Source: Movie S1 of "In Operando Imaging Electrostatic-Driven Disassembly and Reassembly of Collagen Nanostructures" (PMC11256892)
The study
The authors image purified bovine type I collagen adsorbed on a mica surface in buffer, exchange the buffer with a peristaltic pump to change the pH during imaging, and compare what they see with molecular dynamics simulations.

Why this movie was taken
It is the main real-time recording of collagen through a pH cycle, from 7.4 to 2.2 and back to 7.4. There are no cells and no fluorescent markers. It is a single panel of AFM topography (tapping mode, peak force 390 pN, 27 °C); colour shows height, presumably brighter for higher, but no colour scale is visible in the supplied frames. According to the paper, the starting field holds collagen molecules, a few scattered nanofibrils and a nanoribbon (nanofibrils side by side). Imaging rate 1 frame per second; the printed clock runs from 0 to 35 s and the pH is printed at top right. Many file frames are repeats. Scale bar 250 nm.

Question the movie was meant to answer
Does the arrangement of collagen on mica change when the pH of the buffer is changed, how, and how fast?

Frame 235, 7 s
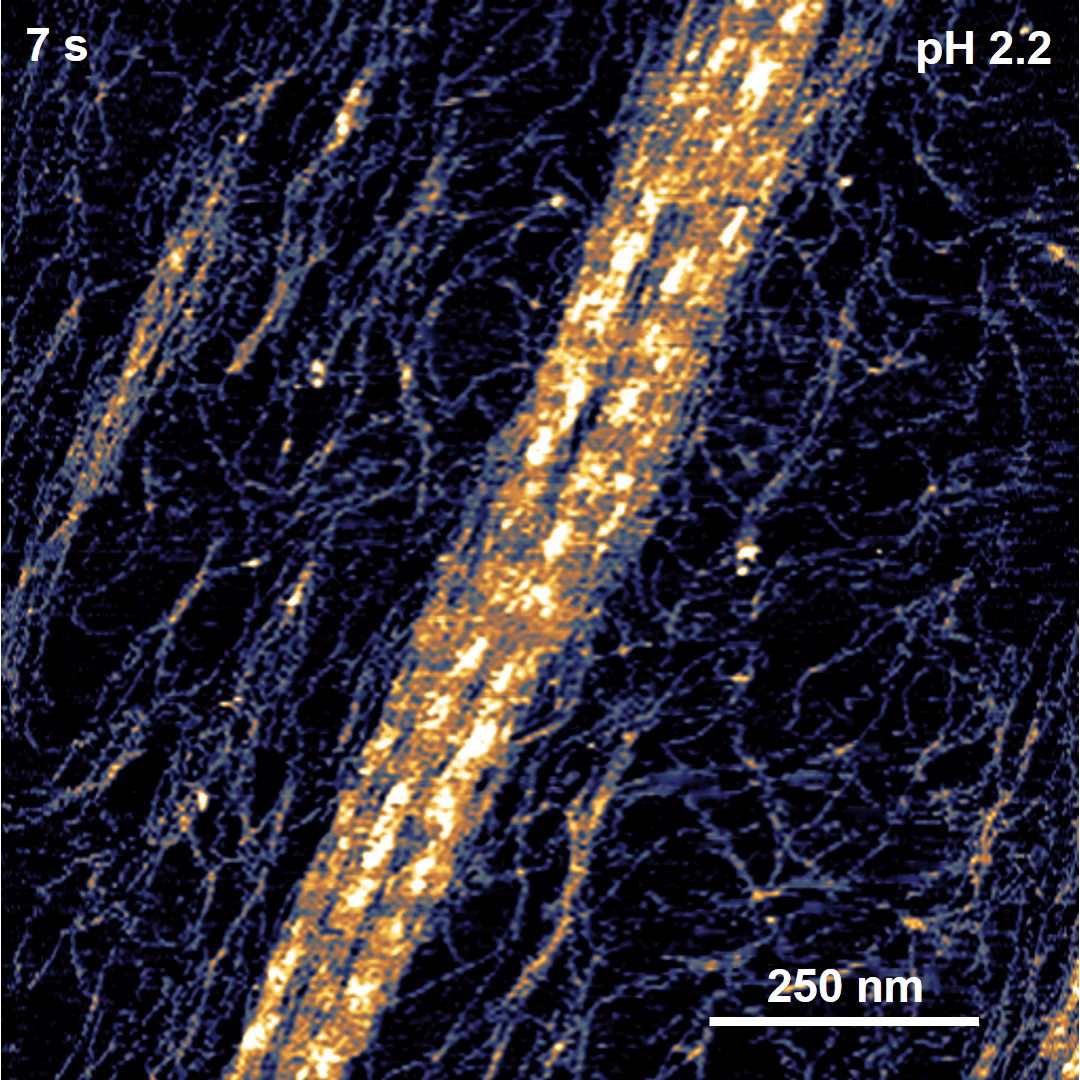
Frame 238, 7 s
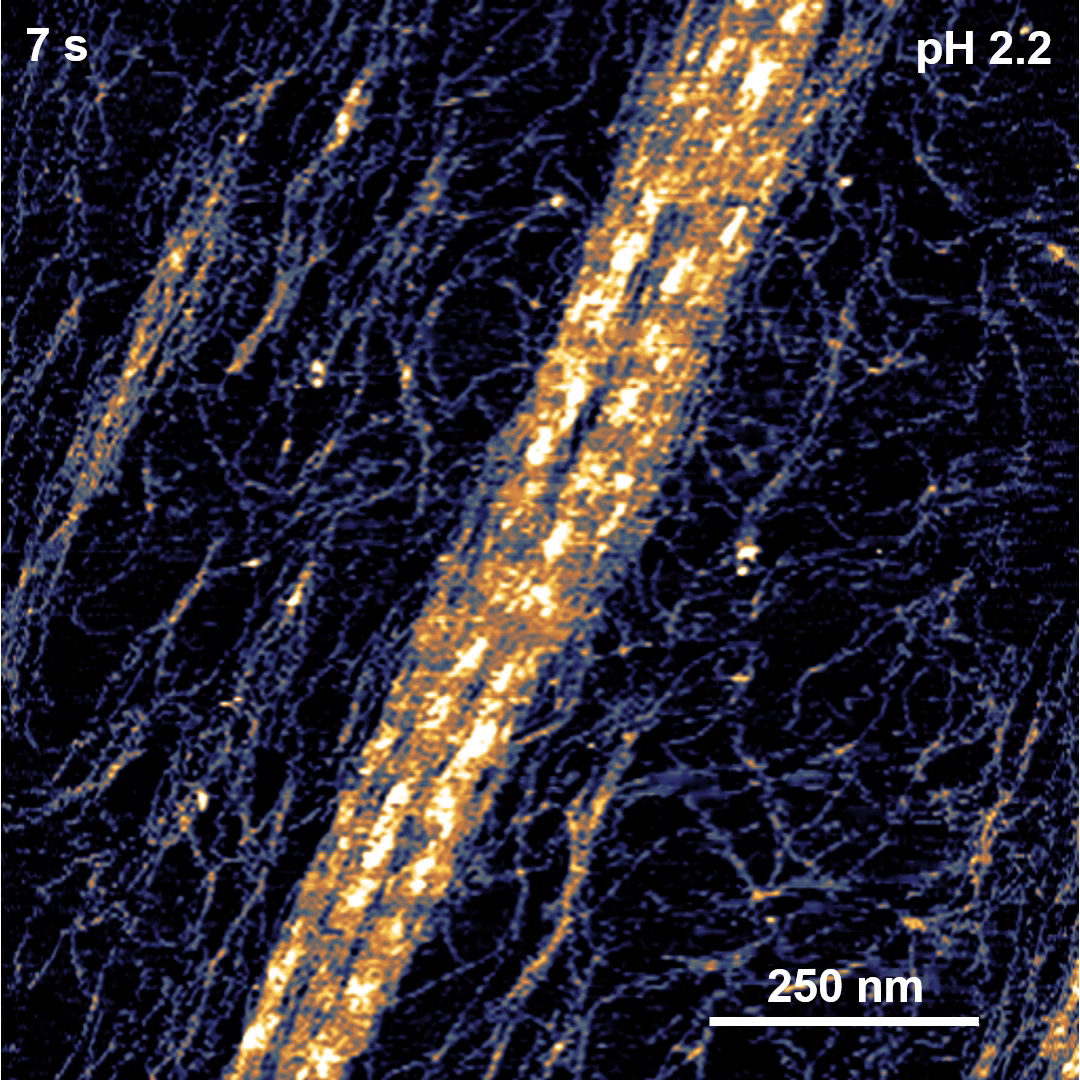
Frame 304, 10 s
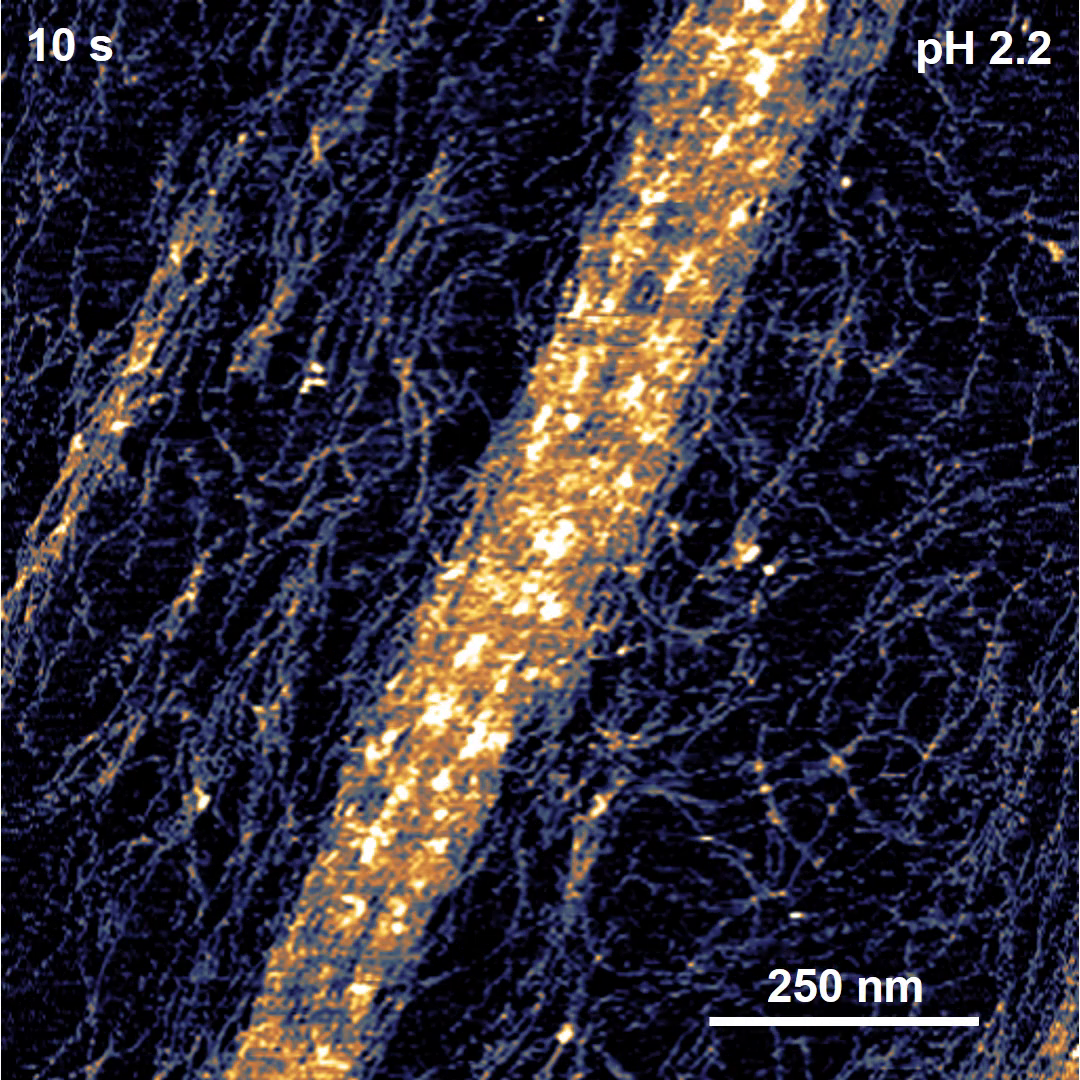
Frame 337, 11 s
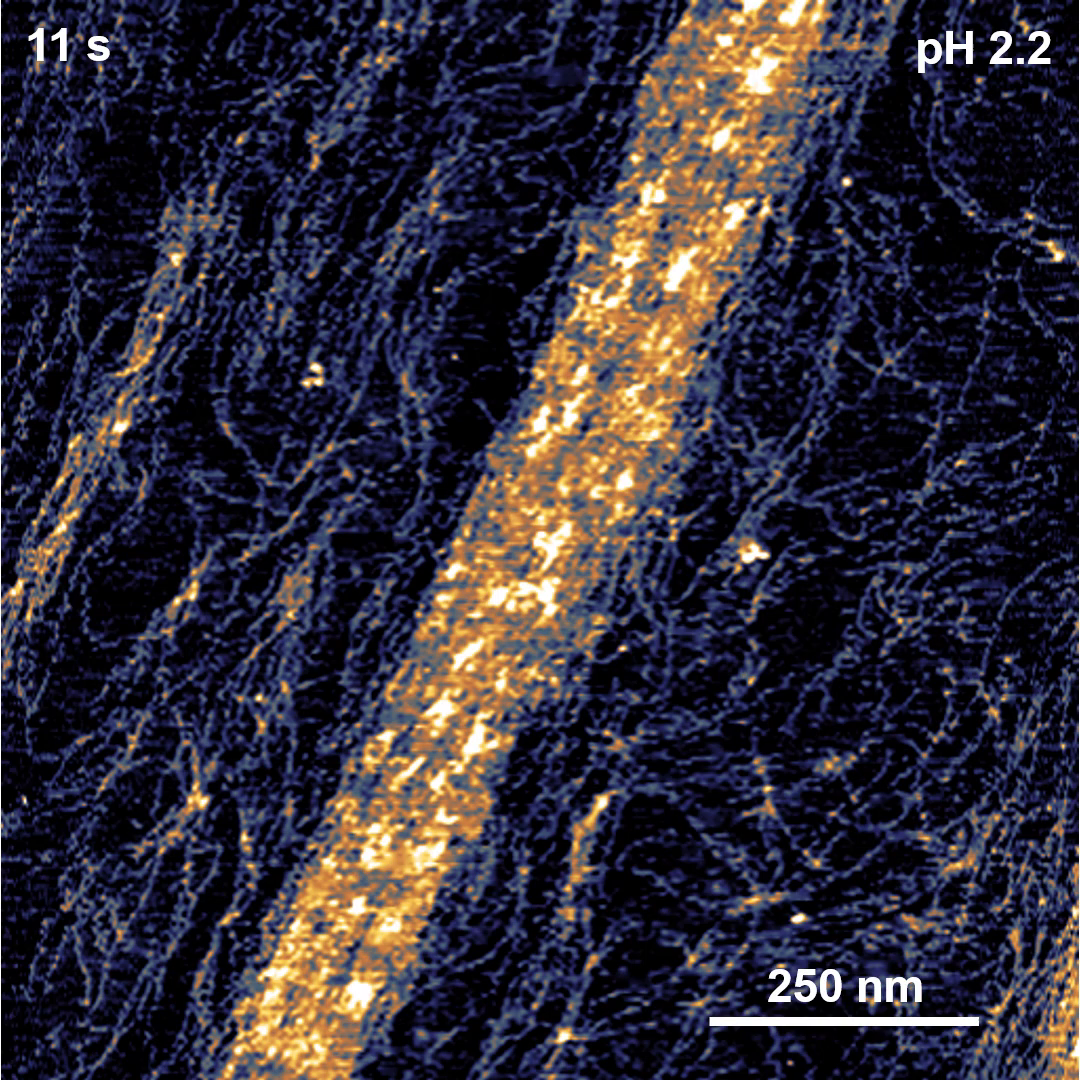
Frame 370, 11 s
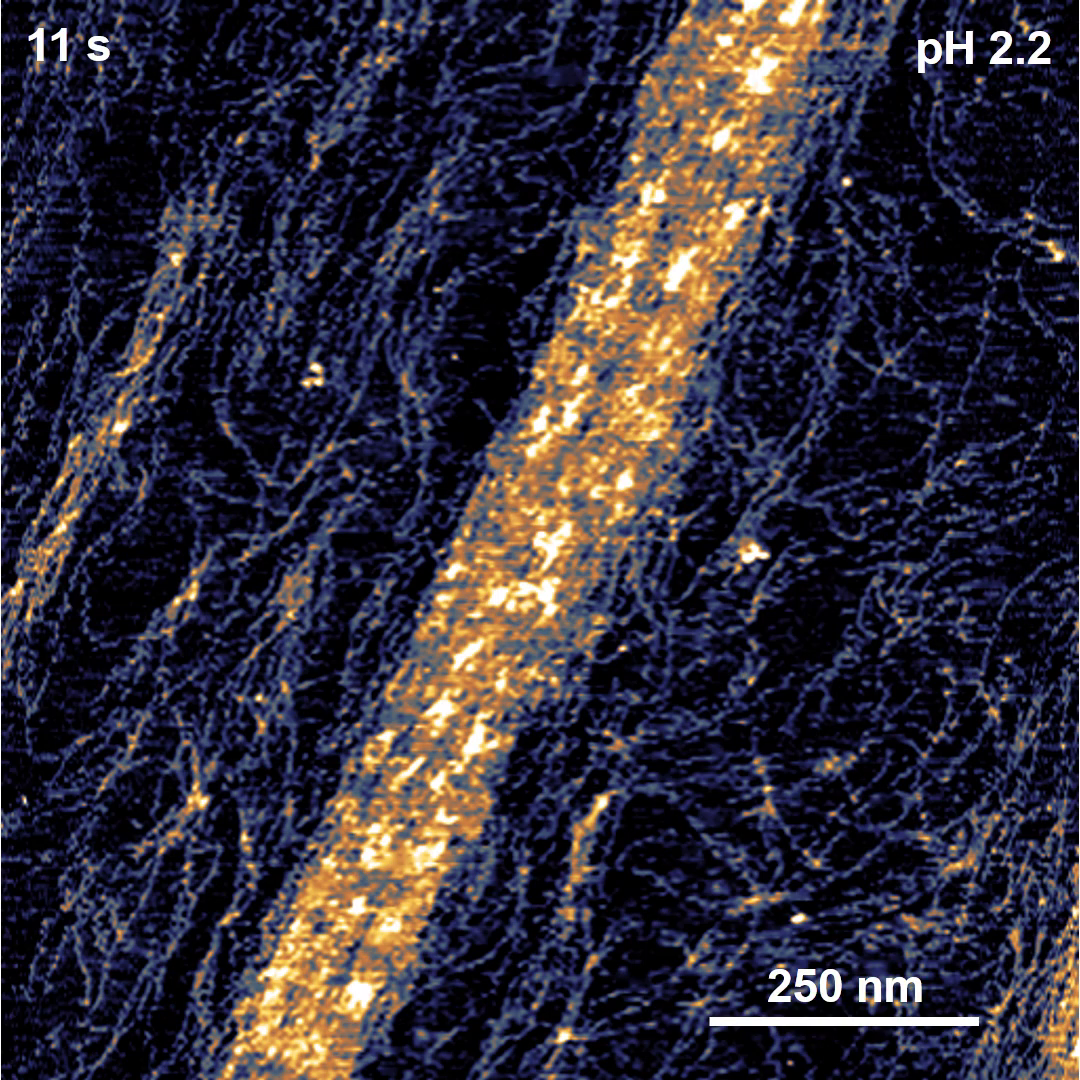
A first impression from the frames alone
The lengthwise 67 nm register survives about 23 s of acid while sideways order is lost. Seen: gaps between nanofibrils close within 1-2 s at pH 2.2, yet the tall patches keep repeating at the D-period in step with their pre-acid positions, and the restored nanofibrils carry tall segments in those same places. Known: D-stagger comes from many charged and hydrophobic contacts between helices, so losing carboxylate charge should weaken the lengthwise register too. Inference: sideways and lengthwise order respond separately to pH, and something (covalent crosslinks, telopeptide contacts, hydrophobic clusters, or a bottom layer pinned to mica) stores the register as a template. This would be structural memory rather than fresh self-assembly.

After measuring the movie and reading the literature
Collagen keeps its 67 nm banding in acid
In one collagen ribbon on mica, acid erased the separate strands within about two seconds, yet the 67 nm crosswise banding stayed in all 22 scans of the spread state, within about a tenth of a period of its earlier position on average.

First, what could not be tested: there is one ribbon, one cycle, no second movie, and no surface or collagen variant, so the cause of what follows is inferred.

Collagen molecules pack with a stagger that gives a 67 nm repeat of tall and low zones. The first reader noticed that when acid erased the separate nanofibrils this repeat seemed to stay. It does. The dominant period is 66.5-67.5 nm in 22 of 22 acid scans and in all 36 scans. Taken lane by lane, 285 of 286 acid lane-scans keep a phase within a quarter period of their own pre-acid value, where chance would give half, and 228 of 286 within an eighth. Lanes stay in step (at least 0.91 in 21 of 21 scans tested, scrambled maximum 0.69) and background bands show almost no repeat. Contrast in the image falls to about 70% by late acid; colour is not calibrated to height. Sideways contrast meanwhile drops from about 0.46 to 0.19 by the eighth second and recovers within two to three scans of neutralisation.

Several measurements limit the claim. The repeat moves about 5 nm on average in acid, unevenly along and across the ribbon. The final ribbon lies 7.9 nm from the start, in the opposite direction, and 13 nm from late acid. Background registration cannot tell sliding from drift. Material that spreads outside the original footprint has a repeat early in acid but none detected late, although an injected signal is recovered. Bright patches beyond the lattice match the start early in acid; by late acid the match fails a shift-tolerant test, and late acid does not match the final ribbon. So the lattice of the core persists; memory of individual patches through acid is not established.

The likeliest explanation is that the ribbon never fully disassembles: upper molecules and sideways cohesion go, while a staggered core on mica guides recovery. The authors already propose a 'memory effect' of molecules held on mica and froze an inner core by hand in their simulation. Crosslinks and telopeptides are unlikely, because PureCol is reported to lack telopeptides. Whether mica or helix contacts hold the stagger is open, and the HCl recipe leaves the true pH uncertain.

Nearest is the source paper itself. Its text calls the acid state disordered and blurred, yet its Fig. S2 shows bands about 43 s into acid in a second run. What remains new is the axial measurement: for this ribbon, lengthwise order in the core outlasts sideways order.

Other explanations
1. Contacts between helices other than full salt bridges hold the stagger without mica (hydrophobic, hydrogen bonds, salt). For: bands span the widened ribbon in Fig. S2; the spread margin still had a repeat early in acid. Against: the margin repeat is not detected late. About 25%; can act together with the best explanation.
2. Covalent crosslinks or telopeptide contacts. Against: PureCol monomer, described in PMC2519089 as pepsin-extracted and lacking telopeptides. Under 5%; residual telopeptides not measured.
3. Artefact (repeated scans, scan lines, clipping, background period). Against: checks. Under 3%. Drift remains a live explanation for the 5-13 nm shifts, not for the repeat.
4. Register lost everywhere and rebuilt on neutralisation. Against: repeat in 22 of 22 acid scans. Under 2% for the core; open for molecules recruited from the margin.
5. Acid weaker than printed: 1 mM HCl in buffer with 10 mM phosphate would not by ordinary chemistry reach pH 2.2. The change in structure is real, but the degree of carboxylate neutralisation is unknown, which weakens any claim that order survives loss of charge. Untested.

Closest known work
Nearest: PMC11256892 (source, opened): same data; already states incomplete disassembly and a mica-held memory. Left as new: the measurement that the 67 nm repeat persists, lane by lane and near its old phase, in a state the text calls disordered.
PMC8477367 (opened in passages): same lab, PureCol on mica at pH 7.4, D-banded microribbons (4.4 nm overlap, 3.9 nm gap); growth, no acid step in the passages read.
PMC2519089 (opened in passages): Vitrogen/PureCol lacks telopeptides; bears on the crosslink rival only.
PMC9103955 (opened in passages): atelocollagen forms fibrils more slowly and less orderly; no acid cycling in the passages read.
PMC13463538 (not opened, abstract): robust collagen-mica adsorption of single molecules; no D-register.
PMC11476811 (not opened, abstract): partly reversible pH swelling of crosslinked collagen gels; bulk.
Ten searches found no open paper tracking D-band phase through acid. Classical acid-swelling diffraction of tendon is a lead from memory, not tested.

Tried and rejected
Scan-line noise, clipping, repeated frames and background periodicity as causes of the repeat. Inner gap lanes as proof that spread molecules carry the register: already above null before acid. Exact restoration of position: rejected, 7.9 nm from the start and 13.1 nm from late acid. Continuous site-specific memory through acid: rejected as a firm claim, because late acid fails the shift-tolerant null against both the start and the final ribbon. A uniform rigid shift in acid: rejected, windows differ. Specks and tile registration to split drift from sliding: inconclusive. Narrow background strips: the lower one reached 14.7 in one acid scan; it lies in the splayed side region, so wider, farther bands were used. Measuring the Fig. S2 stills: figures are not in the sandbox.

